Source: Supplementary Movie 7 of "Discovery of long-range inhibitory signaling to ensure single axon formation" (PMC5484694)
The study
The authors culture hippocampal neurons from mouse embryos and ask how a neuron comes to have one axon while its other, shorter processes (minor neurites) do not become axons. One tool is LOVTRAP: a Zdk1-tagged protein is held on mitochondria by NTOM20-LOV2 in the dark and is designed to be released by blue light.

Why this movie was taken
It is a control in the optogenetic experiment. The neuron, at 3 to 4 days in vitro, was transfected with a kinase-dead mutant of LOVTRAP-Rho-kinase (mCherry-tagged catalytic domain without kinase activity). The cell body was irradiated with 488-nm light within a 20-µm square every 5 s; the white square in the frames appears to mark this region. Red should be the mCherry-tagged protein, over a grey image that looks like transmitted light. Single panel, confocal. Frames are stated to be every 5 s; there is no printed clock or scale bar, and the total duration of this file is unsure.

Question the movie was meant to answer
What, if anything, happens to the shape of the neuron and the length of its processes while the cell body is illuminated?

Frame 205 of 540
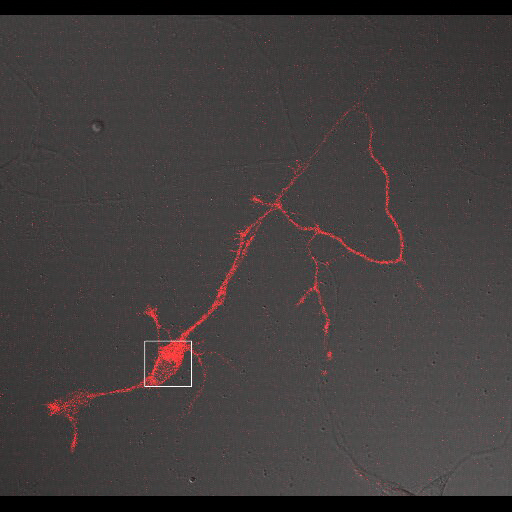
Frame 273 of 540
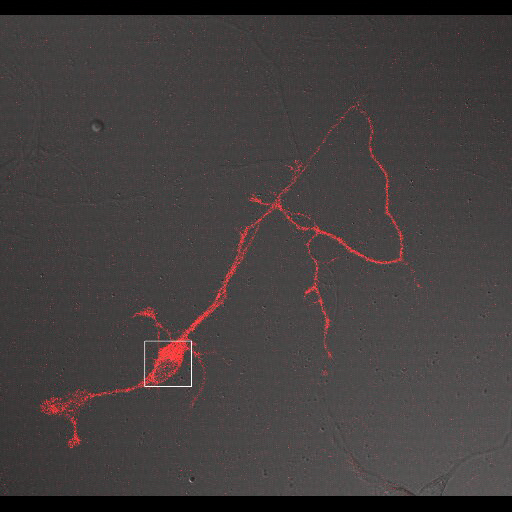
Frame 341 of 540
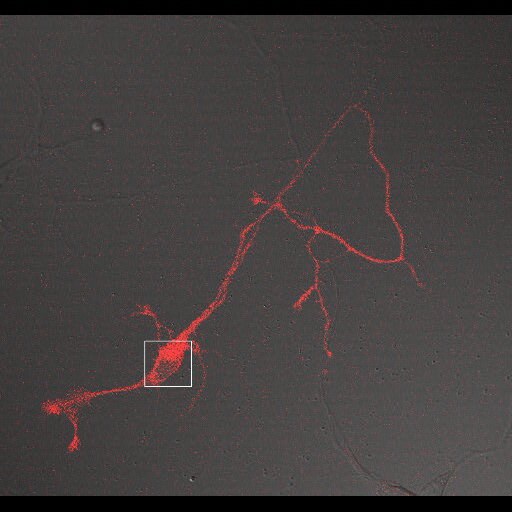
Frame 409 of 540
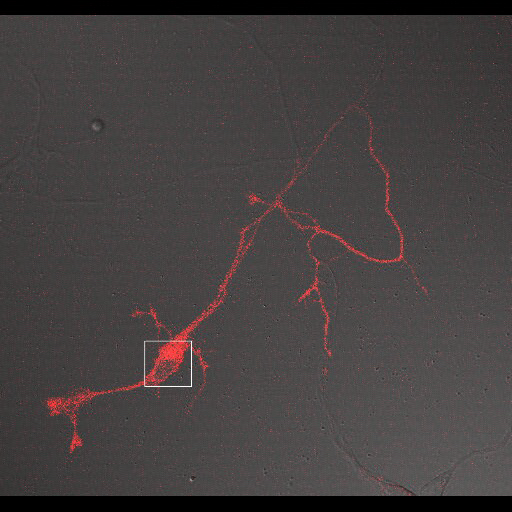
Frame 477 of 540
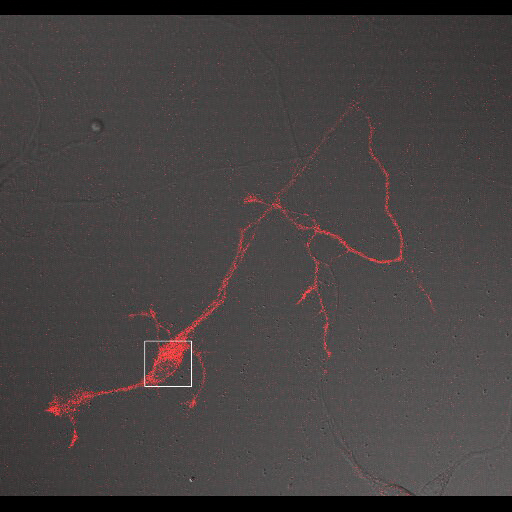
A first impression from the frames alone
Possible relay: a swelling moves down the axon to the soma, and another then leaves along a minor neurite. Seen: a thickening on the proximal axon moves back to the soma by about frame 300. A fan of spikes opens at the root of the curved neurites around frames 293-308 and condenses into a thick root by about 323-339. A swelling then travels out to the tip by about 477. Actin waves are generally described as travelling outward, so soma-directed movement is unusual. That axonal material is handed to a minor neurite is inference from timing and proximity. It would mean that axon and minor neurites exchange growth material through the soma.

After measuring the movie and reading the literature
Axon swelling reaches soma, neighbouring neurite then swells
Once, in one cultured neuron, a swelling crept down the axon to the cell body, protrusions fanned out in the corner beside it, and a second swelling then ran out along the neighbouring short process; whether the first caused the second, or passed material to it, is untested.

What cannot be tested here comes first: these files hold no tracer, no actin marker, no unilluminated control and only three comparable neurons. The one possible repeat did not clearly show the relay. The claim is therefore about one event.

The sequence itself is real. In this kinase-dead control neuron a thickening on the proximal axon moves about 16 um to the cell body between frames 150 and 300. As it arrives, protrusions fan out in the corner between the axon base and the root of the inner curved neurite; corner and axon base peak in the same frame, 305. The root peaks at 362. A swelling pauses near the root until about 425 and then runs to the tip by about 487. Half-rise times keep their order along the route, and averaged images show the fan touching both structures. A general dimming at frames 300-312 has the wrong sign to create the fan.

Whether one swelling leads to the other is doubtful. The corner correlation exceeds every circular shift; the root correlation does not. Only 1 of 3 root-flare episodes had an axonal arrival; those at frames 62 and 224 arose alone and sent nothing out. The outgoing swelling waited long before leaving, and the axon base stayed thick meanwhile. 

In control Movie 6 an inward swelling also runs along a long process, so inward motion occurs in a second cell. Its minor neurite carries two swellings, neither clearly preceded by an arrival. Movie 8 was uninformative. Outgoing swellings with a clear preceding arrival are thus 1 of 3.

The source paper does not discuss this. Fig. 3f shows the same neuron at two time points, with the inner neurite marked resting; the text calls kinase-dead cells unaffected.

Outward growth-cone-like waves are standard and are described as nearly exclusively outward at DIV1. The nearest paper opened is the 2026 Nature study: waves enter single neurites from the soma, and waves moving to the soma occur in 14 of 25 drug-treated neurons but 1 of 19 controls. What is left as new is the pairing of the two, once. An important 2009 paper could not be opened.

Verdict: observation confirmed; two legs of known kinds; causal link about 0.4, coincidence about 0.5; material transfer untested. Actin imaging of the soma edge with photoconversion, and counts of outward swellings with and without an arrival, would decide.

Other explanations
(1) CONTINUATION OR TRIGGERING, about 0.4. FOR: half-rise times run in order 252, 275, 284, 346, 362, 419, 435, 443, 453, 473 from axon to neurite; excess in axon base, corner and root windows is 4,300-4,900 units each, though windows differ in area and this is not a mass balance. AGAINST: one event; root correlation does not beat all shifts; axon base stays thick about 100 frames after arrival, so the swelling did not simply leave.
(2) COMMON CAUSE at the soma shoulder, about 0.08. FOR: repeated flares there. AGAINST: does not explain movement in from 16 um away.
(3) FOCUS, BLEACHING OR DISPLAY ARTEFACT, about 0.02. FOR: dimming at 300-312. AGAINST: wrong sign; motion starts before and lasts after.
(4) EFFECT OF 488-nm LIGHT on the soma as a contributor to any of these: cannot be excluded, since all three neurons are illuminated. AGAINST as sole cause: the inward swelling starts well outside the box.

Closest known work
NEAREST: PMC13538037 (opened, passages only; Nature 2026). Actin waves form at the soma and enter one neurite; waves move from a growth cone to the soma in 14 of 25 neurons under local CK-666 at the soma versus 1 of 19 in DMSO, and dissipate at the treated region. Same: both legs. Left as new: the sequence of an inward axonal swelling without drug and then an outward one next door, seen once.
PMC4805541 (opened, passages): waves 'nearly exclusively' outward at DIV1, 2-3 um/min, stochastic choice of neurite, visible by volume or membrane markers. Same: outward leg.
PMC5741660 (opened, passages): waves emerge at the neurite base, 2.2 um/min. Same: outward leg.
PMC5372798 (opened, passages): no inward actin waves in the passages read.
PMC13400641 (opened, passages): treadmilling actin assemblies that change direction at random; the direction changes read were not in neurons.
PMC12457675 (opened, passages): waves follow neurite orientation; no relay in passages read.
PMC6168249 (abstract only): actin blobs move both ways in dendrites.
PMC2845293 (Flynn 2009) is not in the open collection; Ruthel and Banker 1998/1999 and Katsuno 2015 unread. Any of these may report inward waves.

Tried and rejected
Rejected: fading of the axonal swelling in place; focus step as cause; splice or duplicate artefact; the outer curved neurite as destination, since it shortens through the film with no outgoing swelling.
Went against the relay: root flares at 62 and 224 without arrival; long pauses; axon base still thick after arrival; root correlation not beyond the highest shift; weak axon-flank part of the continuous kymograph, whose path runs beside a saturated-looking shaft; low axon z-scores.
Movie 6: an inward swelling travels about 125 px along the upper process at frames 120-210 (images) and is lost near a branch point, with no clear outgoing partner; that process also carries an outward swelling at about frames 50-90. On the axon flank an inward swelling (frames about 155-200) precedes a root flare (about 190-250), but the soma edge between is silent and an outward swelling was already under way at about 160-185, so it is not counted. Movie 8: every second frame decoded, kymographs dominated by global brightness changes; absence there carries no weight.

